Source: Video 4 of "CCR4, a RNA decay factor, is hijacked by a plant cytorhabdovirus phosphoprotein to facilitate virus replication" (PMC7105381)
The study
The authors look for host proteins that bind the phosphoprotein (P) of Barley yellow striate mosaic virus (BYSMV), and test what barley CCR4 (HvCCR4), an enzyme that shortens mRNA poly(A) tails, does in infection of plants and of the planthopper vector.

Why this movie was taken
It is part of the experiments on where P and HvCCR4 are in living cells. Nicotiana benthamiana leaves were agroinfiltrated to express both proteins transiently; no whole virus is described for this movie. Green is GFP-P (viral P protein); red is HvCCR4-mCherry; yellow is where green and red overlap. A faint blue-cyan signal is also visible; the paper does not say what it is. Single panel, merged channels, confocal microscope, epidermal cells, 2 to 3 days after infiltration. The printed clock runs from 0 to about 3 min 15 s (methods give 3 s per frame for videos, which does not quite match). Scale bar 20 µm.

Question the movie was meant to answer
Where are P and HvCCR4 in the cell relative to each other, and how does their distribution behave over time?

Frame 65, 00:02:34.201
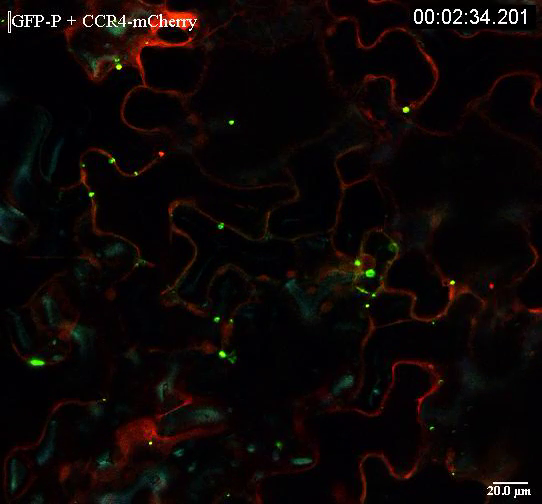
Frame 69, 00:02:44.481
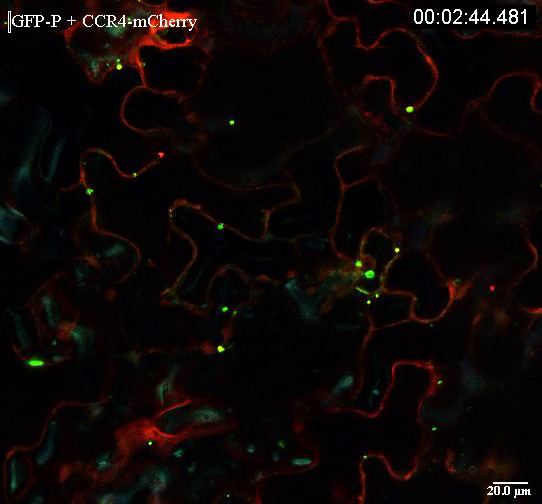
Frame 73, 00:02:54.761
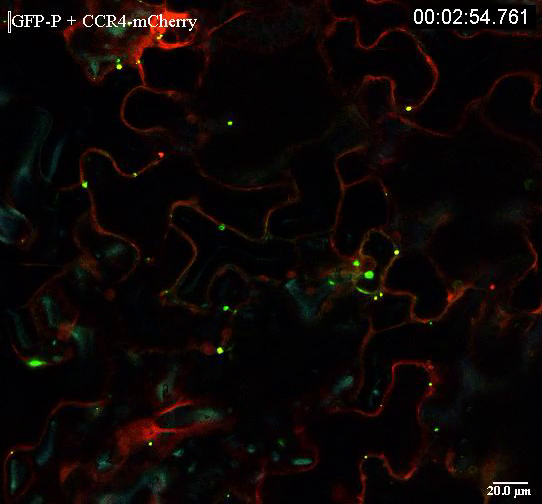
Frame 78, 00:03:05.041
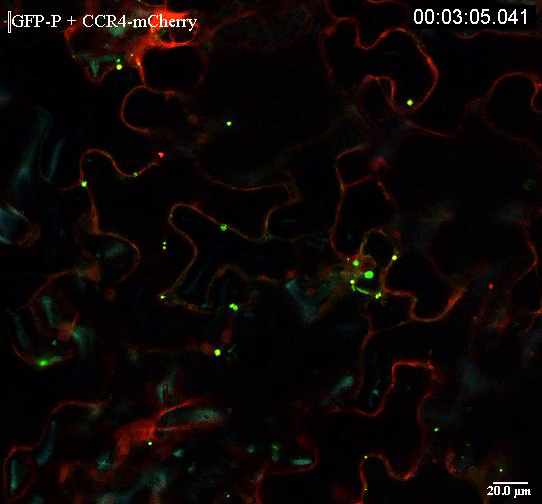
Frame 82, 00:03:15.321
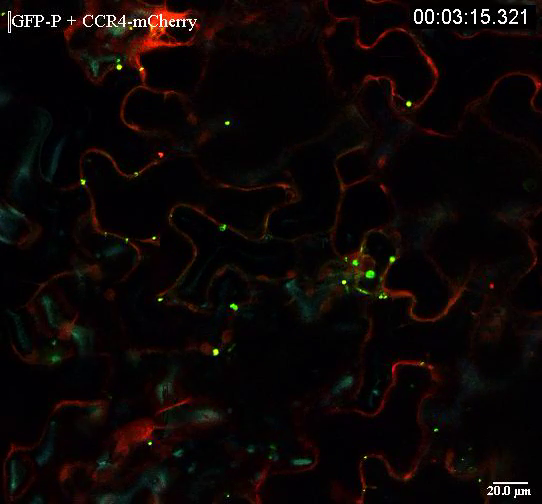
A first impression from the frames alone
One large P body becomes richer in HvCCR4 relative to P within about 10 s and stays so. In frames: the round part of a two-part, P-dominated body shows clearly more HvCCR4 relative to P at 2:44 than at 2:34. It keeps the raised ratio to 3:15, while its immediate surroundings stay dim and the body barely moves. In the same interval the ragged P-only part beside it is reduced to a thread. Inference: HvCCR4 may enter a P condensate after contact with HvCCR4-rich cytoplasm, or P and HvCCR4 may sort between the two parts. Rotation, a depth change or replacement by another body remain possible. It is the only candidate here for a sustained composition change inside one body.

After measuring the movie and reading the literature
Viral body turns yellow as it sharpens
One blob of viral protein out of 18 followed seems to gain a plant enzyme within ten seconds and keep it for the last half minute, but it moves and sharpens at that moment, its green signal is clipped, and a neighbour makes an equally long switch and then reverses, so the movie does not show that the enzyme went in.

Viral phosphoprotein (P) gathers into moving droplets in leaf cells, and the host deadenylase HvCCR4 is found in many of them. The first reader saw one droplet turn from green to yellow between 2:34 and 2:44 and suggested that HvCCR4 had entered it.

What cannot be tested comes first. Entry can be told from a change of depth only with a z-stack and unclipped GFP, and neither exists here. A general test of the depth idea was weak: 14 of 21 large ratio steps went with sharpness, against 91 of 173 small ones, which is not beyond chance. So the depth account is for this body, not a rule for the movie.

The colour change is real in the pixels, in 1 of 18 tracked bodies. The movie has 20 acquired time points 10.28 s apart. In one step the core red/green ratio goes from 0.56 to 0.77 and ends at 0.84. In unclipped pixels it goes from 0.29 to 0.65 and ends at 0.72, also with the ragged side masked. It is the largest such rise in 194 steps.

The description needs correcting. Green is clipped in the body, so a parallel rise in P would be hidden. The body moved about its own width in the key step (5.7 px) and sharpened.

Persistence is also not special. Two of 18 tracks held a change. The other, by the central lobes, was yellow for four time points, then green and speckled, nearly vanished at frame 64, and yellow again at frame 72. Its unclipped ratio ran 0.25, 0.96, 0.38, 0.84. The target is seen for only four raised time points. If the neighbour is one body, which 10 s gaps cannot prove, repeated filling and emptying is the less likely reading. In Video 6 one body with other labels is bluer when faint (green/blue 0.60, then 0.80 bright, then 0.59).

Evidence against my reading: a simulation of clipping and colour subsampling does not double the unclipped ratio; ratio and sharpness steps are hardly correlated overall (rho 0.14); and the neighbour has large steps without a matching sharpness change.

The passages and figures opened in the paper show co-localized bodies and do not follow one body's composition. A later paper shows P granules are liquid and exchange P, so entry is plausible but not shown. I give depth 55%, replacement or overlap 20%, real entry or sorting 15%, and score it low.

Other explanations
1. Replacement or overlap of two bodies at different depths, about 20%. For: two-part shape, 10 s gaps, 5.7 px step, loss of the ragged part. Against: a round part is present at each time point from 2:23. Not separable from depth change without z.
2. Real entry of HvCCR4, or sorting from the ragged part, about 15%. For: red sum up 1.65x with clipped green flat, unsaturated ratio doubles and holds for 4 time points, and focus is a weak general predictor. Against: 1 of 18 bodies, moving and sharpening at that step; the only other sustained change, equally long, reversed.
3. Rotation of a layered body, about 5%. For: ring-like green in the neighbour. Against: that look goes with faintness.
4. Sequential channel capture, about 5% with other causes. Red-green offset versus velocity: y rho 0.06, x rho 0.15, p 0.03. Little support in the plane; motion in depth between channels is not excluded.
5. Codec colour bleeding from the green tail: unlikely alone. Simulated tail effect at most 0.02 and masking the tail side keeps the jump.
6. Bleaching of GFP: could explain the slow drift of the still body at (67, 121), 0.59 to 0.86, not one step.

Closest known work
Nearest opened: PMC8887900 (passages), same lab: BYSMV GFP-P granules are liquid, recover about 56.7% within 150 s after bleaching, move on ER/actin, fuse, and take up N and L. Same: P granules exchange content with their surroundings. Differs: in the passages read, entry of CCR4 or another host protein into one granule is not timed. 
PMC7105381 (source; passages and figures): same two proteins in the same granules; recruitment from stills and co-localized moving bodies; no single body followed for composition.
PMC3984138 (abstract passage only): non-simultaneous two-channel imaging misleads colocalization of moving vesicles; same class of problem, other system.
PMC12366689 (search opening only): P condensates of another plant virus recruit host factors.
Left as new: only an untested hint, in one body, that HvCCR4 could enter a P granule within about 10 s.

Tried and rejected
Focus as a general rule for ratio steps: weak, 14 of 21 large steps (13 of 20 without the target); with the core ratio 15 of 22 (14 of 21 without the target), all-step rho 0.16, 8 of 14 tracks positive. Pooled level correlation, ratio versus sharpness, rho 0.37 in 200 measurements and versus spread -0.22; single tracks range from clearly positive to negative. Clip-aware fits of green: unstable peaks 364-827, so true P not recovered. Fixed-composition simulation: explains the core rise, not the doubled flank. Green-tail bleeding as sole cause: rejected. Field-wide change: median of all bodies only 0.66 to 0.70 over the key step, so the change is local. Integrated ratio across tracks: undefined near bright neighbours, not used. Automated links may join different bodies across 10 s gaps.

